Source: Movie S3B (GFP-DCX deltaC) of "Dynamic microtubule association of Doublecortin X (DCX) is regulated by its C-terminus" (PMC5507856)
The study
The authors use fluorescence recovery after photobleaching (FRAP) in living cultured COS-1 cells (monkey fibroblast-like, no endogenous DCX) to measure how DCX exchanges on microtubules, and test the role of its C-terminal region, drugs that alter microtubules, and hyperosmotic stress.

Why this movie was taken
It appears to be the untreated control paired with a movie of sorbitol-treated cells (0.5 M, 1 h). Cells transiently express GFP-DCX ΔC (green), DCX residues 1–275 without the C-terminus (276–366). Single panel, live confocal imaging, 63x objective, 37 °C. In the protocol, ten prebleach images are taken, a small region containing microtubule structures is bleached (1 s, full laser power), and recovery is recorded every 3 s for 60 s. How the 60 movie frames map onto this timing is not stated; some frames are repeated. No clock or scale bar is visible in the supplied frames.

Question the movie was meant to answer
After a small region is bleached, does GFP-DCX ΔC fluorescence return there without hyperosmotic stress, and if so how fast and how completely?

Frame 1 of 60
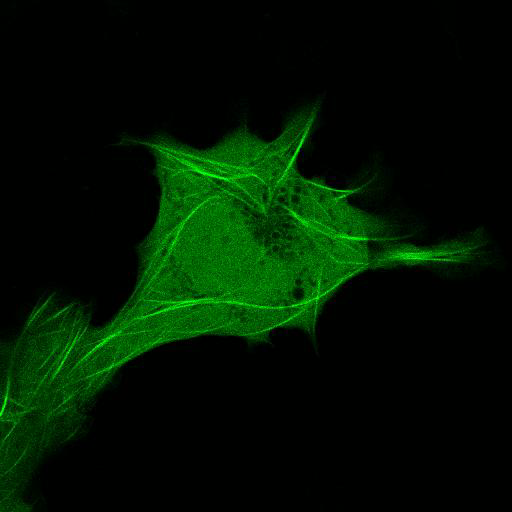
This COS-1 cell has no doublecortin of its own, so the filaments it shows are microtubules carrying the introduced GFP-DCX ΔC. The construct keeps the tandem DC domains, known from other work to bind the lattice between protofilaments and stabilise it, but lacks the serine/proline-rich C-terminus. Each molecule is expected to alternate between a bound state and a freely diffusing one.

Both pools are visible. Thick, bright cables, probably bundled microtubules, sweep around the smooth, oval, presumed nuclear area and run into the processes, and several converge beside it, perhaps near the centrosome. The strong haze between them is unbound protein, a ready supply for exchange. It also fills the presumed nucleus but is excluded from a cluster of vesicle- or vacuole-like compartments. A second expressing cell, or an extension of this one, lies alongside.

Bleaching will destroy GFP in one patch without necessarily removing the protein, so fluorescence can return only as unbleached molecules diffuse in and replace dark ones on the microtubules. The cables look continuous, consistent with the prebleach state. One straight-edged drop in signal at the base of the long process is ambiguous: it could be cell shape or prior light exposure. One frame cannot reveal the exchange rate.

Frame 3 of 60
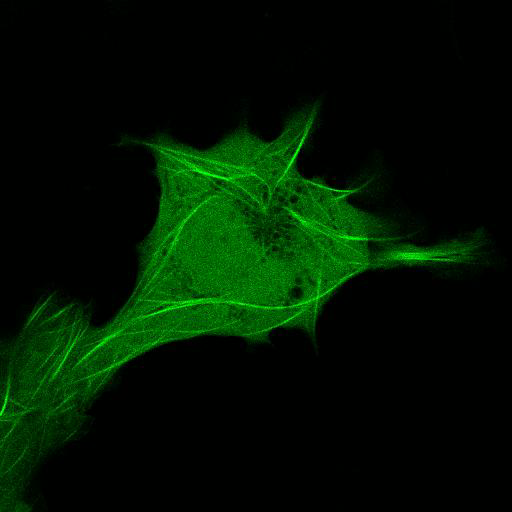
The microtubule network is holding its overall layout, and the balance between bound and unbound GFP-DCX ΔC looks unchanged. The thick cables stay bright and continuous around the presumed nucleus and into the processes, with no new dark patch. This fits a prebleach baseline, in which steady signal can still hide rapid exchange, because molecules that leave are replaced by equally bright ones.

The cell itself is active: the vacuole-like compartments beside the nucleus shift and rearrange, and the cables near them bend slightly. Motor-driven transport and cytoplasmic forces probably cause this, although small focus changes could contribute.

The straight-edged drop at the base of the long process remains sharp and in the same place. If it were an old bleach boundary in the freely diffusing pool, it should blur within seconds, so its persistence makes prior bleaching less likely, though the frame interval is uncertain. A step in cell thickness or an imaging boundary remains possible.

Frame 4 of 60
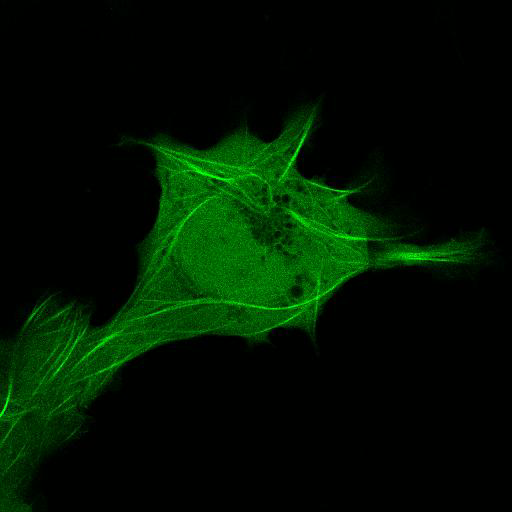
The bleach has just been made. In the cytoplasm on the side of the nucleus facing away from the vacuole cluster, GFP-DCX ΔC loses about 30% of its signal between frames 3 and 4, in a broad patch crossed by the long lower cable and thinner microtubules. Cables and haze there both fall to about 70–75% of their earlier brightness, so bound and free molecules were darkened together. The cables still stand out in unbroken lines: the label dimmed, and the microtubules remain. Soft flanks suggest that dark and bright molecules were already mixing during the bleach.

The patch stops sharply at the nuclear border, and the nucleus keeps about 99% of its signal. The nucleus now looks much brighter than the cytoplasm beside it (about 1.3 times, from 1.05) because that cytoplasm was bleached; import need not be invoked. The nuclear pool evidently was not drained through the pores on this time scale.

Far from the patch, next to the vacuoles, one cable bows into a rounder arc and the upper bundle no longer reaches the convergence point. Motor forces or a small focus shift could explain this. The straight edge at the long process does not change with the bleach.

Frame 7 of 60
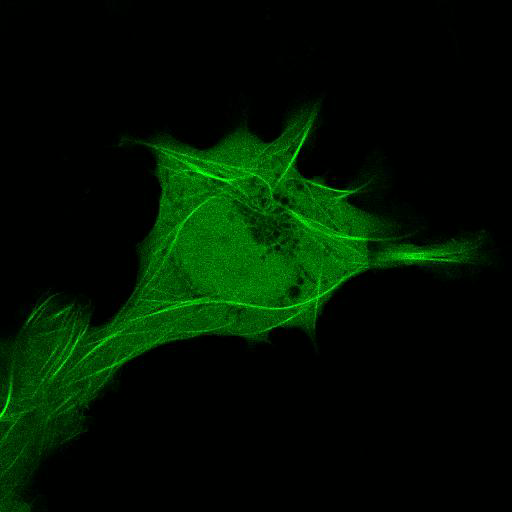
GFP-DCX ΔC is quickly refilling the bleached patch. Relative to unbleached cytoplasm, the patch climbs from about 71% of its prebleach level at frame 4 to 80% at frame 5 and 87% at frame 7, so a little over half of the lost signal is back within three frame steps. The cables recover with the haze around them, both reaching about 87%. Bright molecules must therefore be taking dark ones' places on microtubules that stay put, which fits rapid unbinding and rebinding fed by diffusion; bulk replacement of the microtubules would not be expected to follow the free pool so closely.

Dark molecules spread outward meanwhile. The arm toward the neighbouring cell and the strip beneath the nucleus dim to about 87–91% as the centre brightens, so the patch becomes shallower and wider. The nucleus does not dim, which suggests that its pool mixes with the cytoplasm much more slowly.

Beside the vacuole cluster, the bowed cable keeps changing shape gradually: its lower limb swings into a smoother curve and thin filaments beneath appear to curl around small vesicles. Gradual reshaping favours real bending by motors or jostling organelles over a focus jump.

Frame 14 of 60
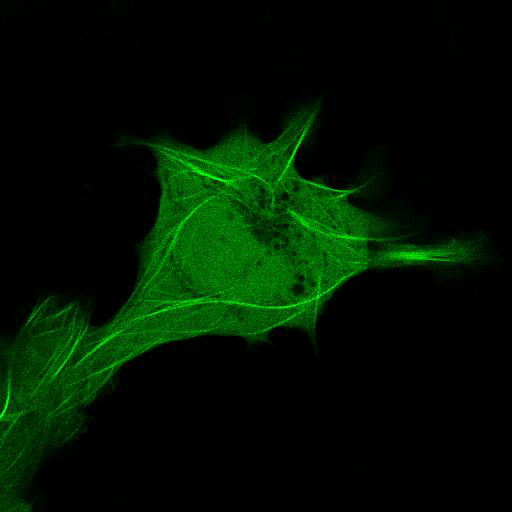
Recovery is slowing as the bleached patch nears the level of its surroundings. It rises from about 87% to 94% of its prebleach level, with nearly four fifths of the lost signal back by frame 14, and cables and haze still rise together. A fast start and slower tail are expected when local exchange gives way to dilution of dark molecules through the whole cytoplasm. Indeed, cytoplasm far from the patch slips by about 2–3% between frames 4 and 14. The nucleus stays level, so little mixing across its envelope is seen. Passive passage is known to be slow for proteins above roughly 40–60 kDa [PMC9437005], and this fusion is about 58 kDa.

The cell beyond the arm does not dim while the arm does, so it is probably a separate neighbour that shares no cytoplasm with this one.

Beside the nucleus, the bowed cable's limb straightens and the thin filaments below it fade, perhaps by sliding or leaving focus. The vacuole-like compartments shift in different directions, which favours motor pulling or jostling over whole-cell drift. A shallow notch sets off a lower nuclear lobe, either indentation or an existing fold coming into focus.

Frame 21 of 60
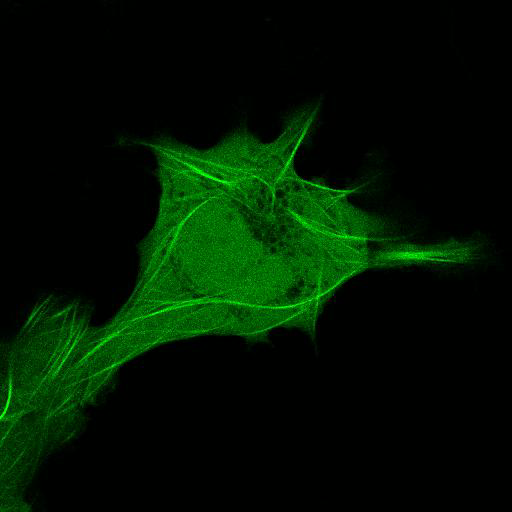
The bleached patch is nearly refilled. GFP-DCX ΔC there reaches about 97–98% of its prebleach level relative to unbleached cytoplasm, and the nucleus is again only slightly brighter than the cytoplasm beside it (about 1.08 times, close to the value before bleaching). The brief strong nuclear contrast was thus mostly a darkened cytoplasm that has now been resupplied. Any fraction held permanently on these microtubules must be small; the cables are at about 94% and the haze at about 97%, a difference small enough for slight cable movement or focus to explain.

Elsewhere, organelles and probably the optical plane shift slowly. The compartments around the bowed cable resolve into more numerous small profiles, the large vacuole at the lower nuclear edge loses its sharp outline, and the two-lobed nuclear border becomes clearer. Changes that come together like this are better explained by focus drift added to organelle movement than by vacuole loss or new folding.

The bundle from the upper process again reaches close to the bowed cable, so its end had probably left the focal plane and disassembly is unlikely. The bowed cable now largely holds its shape.

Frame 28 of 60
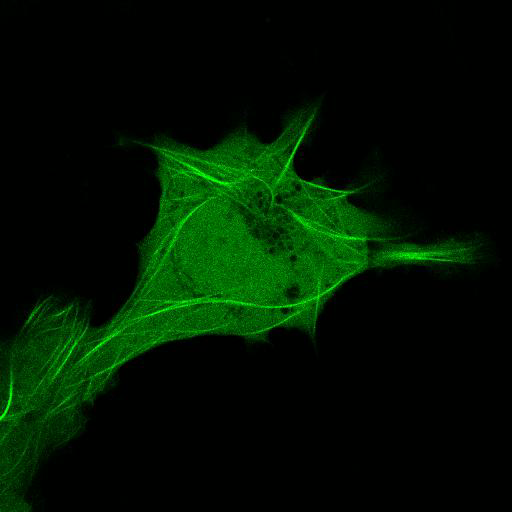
The free and bound pools have essentially evened out: the bleached patch now sits at about 99–100% of its prebleach level relative to the rest of the cytoplasm, and its cables are continuous and bright. Further exchange probably continues, but swapping molecules in a mixed pool leaves no visible trace.

The microtubules beside the vacuole cluster are bending again. The bowed cable's descending limb, nearly straight at the start, curls gently until its tip turns back toward the nucleus. It stays labelled, so GFP-DCX ΔC remains on the curved lattice or is replaced as fast as it leaves. Motors or moving organelles probably push on it.

The compartments that exclude the protein also regroup: several become darker, rounder and more separate around the cable. The large one at the lower nuclear edge regains a crisp outline, with a smaller one beneath the long cable, so it had not been lost. The lower nuclear lobe meanwhile blurs into the cytoplasm and faint intranuclear spots return, so part of this is focus drifting back.

The straight boundary at the long process persists unchanged while the bleached patch refilled, so it is not behaving like bleached mobile protein.

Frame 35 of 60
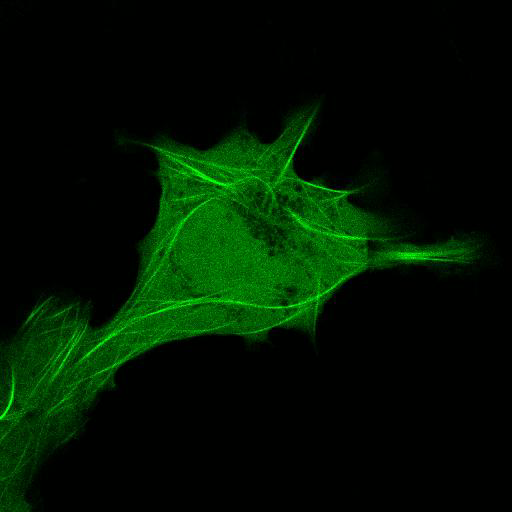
The cell is moving its organelles through the space between the microtubules. One round compartment that excludes GFP-DCX ΔC leaves the lower end of the perinuclear cluster and travels, slowly at first and then faster, toward the large vacuole at the lower nuclear edge, reaching its side before the group blurs into an irregular patch. Its neighbours do not shift with it, so motor-driven transport along a track is likelier than drift. Contact or fusion cannot be confirmed, because the vacuole loses its outline and the lower nuclear lobe becomes clearer together, which again suggests a small change of focus.

The bowed cable keeps its gently hooked limb while its arch grows rounder late in the interval and thin filaments show beside it, so bending continues on microtubules that stay labelled.

The formerly bleached patch stays level with the surrounding cytoplasm, and its long cables remain continuous: recovery has reached its plateau. The boundary at the long process keeps the same twofold step, so it is more likely a difference in cell thickness or an imaging boundary than a bleach mark.

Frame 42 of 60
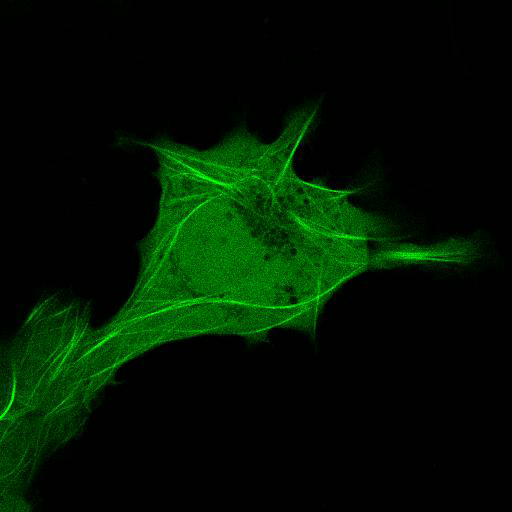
The organelles beside the nucleus keep shifting among the microtubules, and the large cables hold their course. At the lower tip of the perinuclear cluster, small round compartments that exclude GFP-DCX ΔC separate from the group, and one stays beside the nucleus while its neighbours change position. Short, independent moves like these suggest intermittent motor pulling or jostling, although no single track can be followed.

At the lower nuclear edge, a compartment pressed against the long cable becomes darker and rounder beside the irregular patch. The two stay distinguishable, so the contact seen earlier gives no support for fusion. The darkening itself may be the compartment moving into focus, since the nuclear border and a faint spot near its upper edge change visibly too.

The bowed cable stays labelled and keeps its domed arch, while its hooked limb straightens. That part of the bend is reversible, as expected of an elastic filament when force relaxes.

The formerly bleached patch stays level with the rest of the cytoplasm, so GFP-DCX ΔC shows no sizeable immobile fraction there. The boundary at the long process does not refill.

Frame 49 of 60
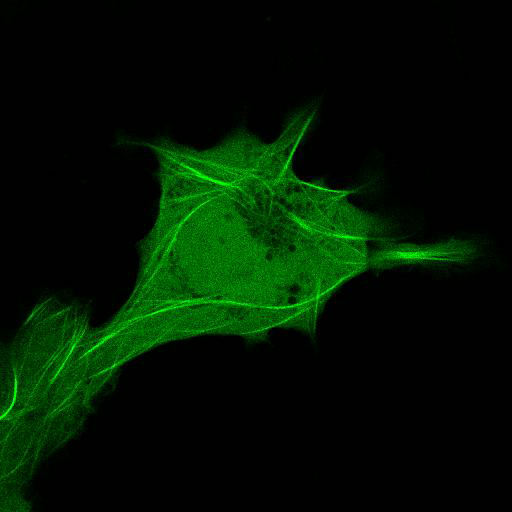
The microtubules beside the nucleus now show as a fan hanging beneath the arch. The bowed cable becomes fainter but keeps a domed crown, while several thin filaments come into view running down from it between the compartments that exclude GFP-DCX ΔC. The arch may be splaying as forces shift, or filaments already there could have entered focus, so new microtubule growth is not shown.

The organelles are quieter than before. Two round compartments at the lower tip of the cluster move only slightly. At the lower nuclear edge, the irregular patch resolves into a rounded compartment stacked above the one against the long cable. Their continued separation further weakens the idea of fusion.

The cell edge is active too: a small protrusion begins to push out at the base of the long process. Fine filaments become clearer just on the cell-body side of the straight boundary there, but the step itself remains without clear refilling.

The formerly bleached patch stays level with the surrounding cytoplasm and its long cables remain continuous, so recovery holds at its plateau.

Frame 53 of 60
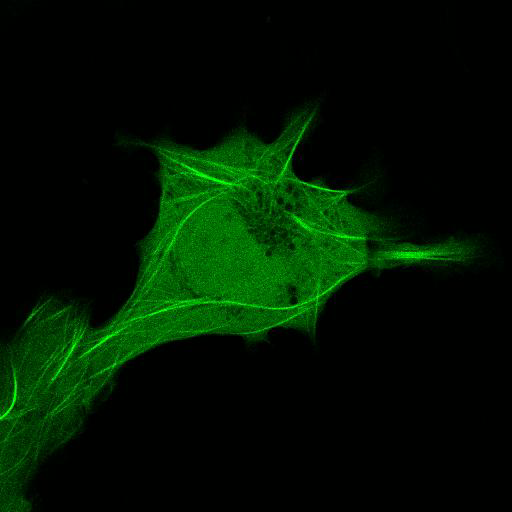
The perinuclear compartments keep regrouping while the microtubule fan beneath the arch holds its general form. Between the fan and the short thick cable on the far side of the cluster, several round profiles that exclude GFP-DCX ΔC become progressively darker and more separate, and their spacing changes from step to step. They probably move among the microtubules through motor pulling or jostling. Faint intranuclear spots fade over the same interval and a dark crescent along the nuclear border becomes clearer, so slight focus drift may also make the compartments more visible.

The thin filaments of the fan persist, still labelled, so they were not a passing flicker, although whether they splayed from the arch or entered focus is unresolved; the arch itself is now faint. At the lower nuclear edge, the two stacked compartments stay together, and their narrowing gap does not establish fusion.

The patch bleached at the start can no longer be told from its surroundings: GFP-DCX ΔC is back to its prebleach level there, within a few percent, on cables that kept their course. The step at the long process stays without clear refilling.

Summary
GFP-DCX ΔC labels microtubules and also forms a diffuse pool in the cytoplasm and presumed nucleus. Frames 1–3 are a steady baseline. Between frames 3 and 4 a broad patch of cytoplasm beside the nucleus, on the side away from the vacuole cluster and crossed by the long lower cable, is bleached to about 70% of its earlier signal. The patch refills fast at first, then more slowly, while dark molecules spread into neighbouring cytoplasm. Cables and haze recover together, and the cables keep their course, so molecules exchange on a standing scaffold.

Away from the bleach, a perinuclear cable bows by frames 4–7, straightens by 14, hooks gently by 28 and relaxes by 42; by 49–53 its arch is faint, with thin filaments below. Compartments that exclude the protein regroup throughout; one travels toward the lower nuclear edge around frames 28–33, without evidence of fusion. Small focus changes complicate these readings. Growth and disassembly are not established.

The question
Yes, fluorescence returns, quickly and nearly completely. Relative to unbleached cytoplasm, the patch is at 71% of its prebleach level in frame 4, 87% in frame 7, 94% in frame 14, 97–98% in frame 21 and about 100% from frame 28. Half the loss is recovered in two to three frame steps. Uncorrected, it ends near 97%, because bleached molecules also dilute the whole cytoplasm by a few percent. No sizeable immobile fraction appears.

Seconds are uncertain: the file holds 3 prebleach and 50 postbleach frames, then repeats of frame 53, which does not match the protocol. Steps of 3 s would give a half-time near 7 s; 50 frames spread over 60 s, near 3 s. Because the patch is wide and contains much free protein, diffusion contributes and an unbinding rate cannot be read directly. In the paired sorbitol-treated cell, about half the loss is also back in two to three frame steps; one cell each, with different spot depth, cannot settle a difference.

The straight-edged drop at the long process is present before the bleach, keeps about a twofold step through frame 53 and does not refill. It is not the FRAP region; thickness or an imaging boundary is likelier.

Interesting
First, the bleach stops at the nuclear border and the nucleus does not dim while the cytoplasm mixes. The nucleus briefly looks 1.3 times brighter than the cytoplasm beside it (frame 4, from 1.05), then returns to about 1.07–1.08. Nuclear exchange is probably slow. DCX is reported to carry an import signal near residues 47–70 [PMC7017634], which ΔC keeps, so import over hours is possible. Confidence in slow mixing is fairly high, in import low. Bleaching the nucleus, with GFP alone and a signal mutant, would test this.

Second, cables recover nearly in step with the haze (both about 87% at frame 7). Binding may be so brief that supply by diffusion sets the pace, or free protein above and below the cables may dominate the signal. Confidence in joint recovery is high, in mechanism moderate. Bleach spots of different sizes, GFP alone and full-length DCX would separate these.

Third, the perinuclear cable bends and relaxes without obvious loss of label (frames 4–42), and compartments move independently among the cables. Motors or jostling organelles could cause both. Confidence in movement is high, in cause low. Tubulin co-labelling, organelle markers and dynein or kinesin inhibition would help.

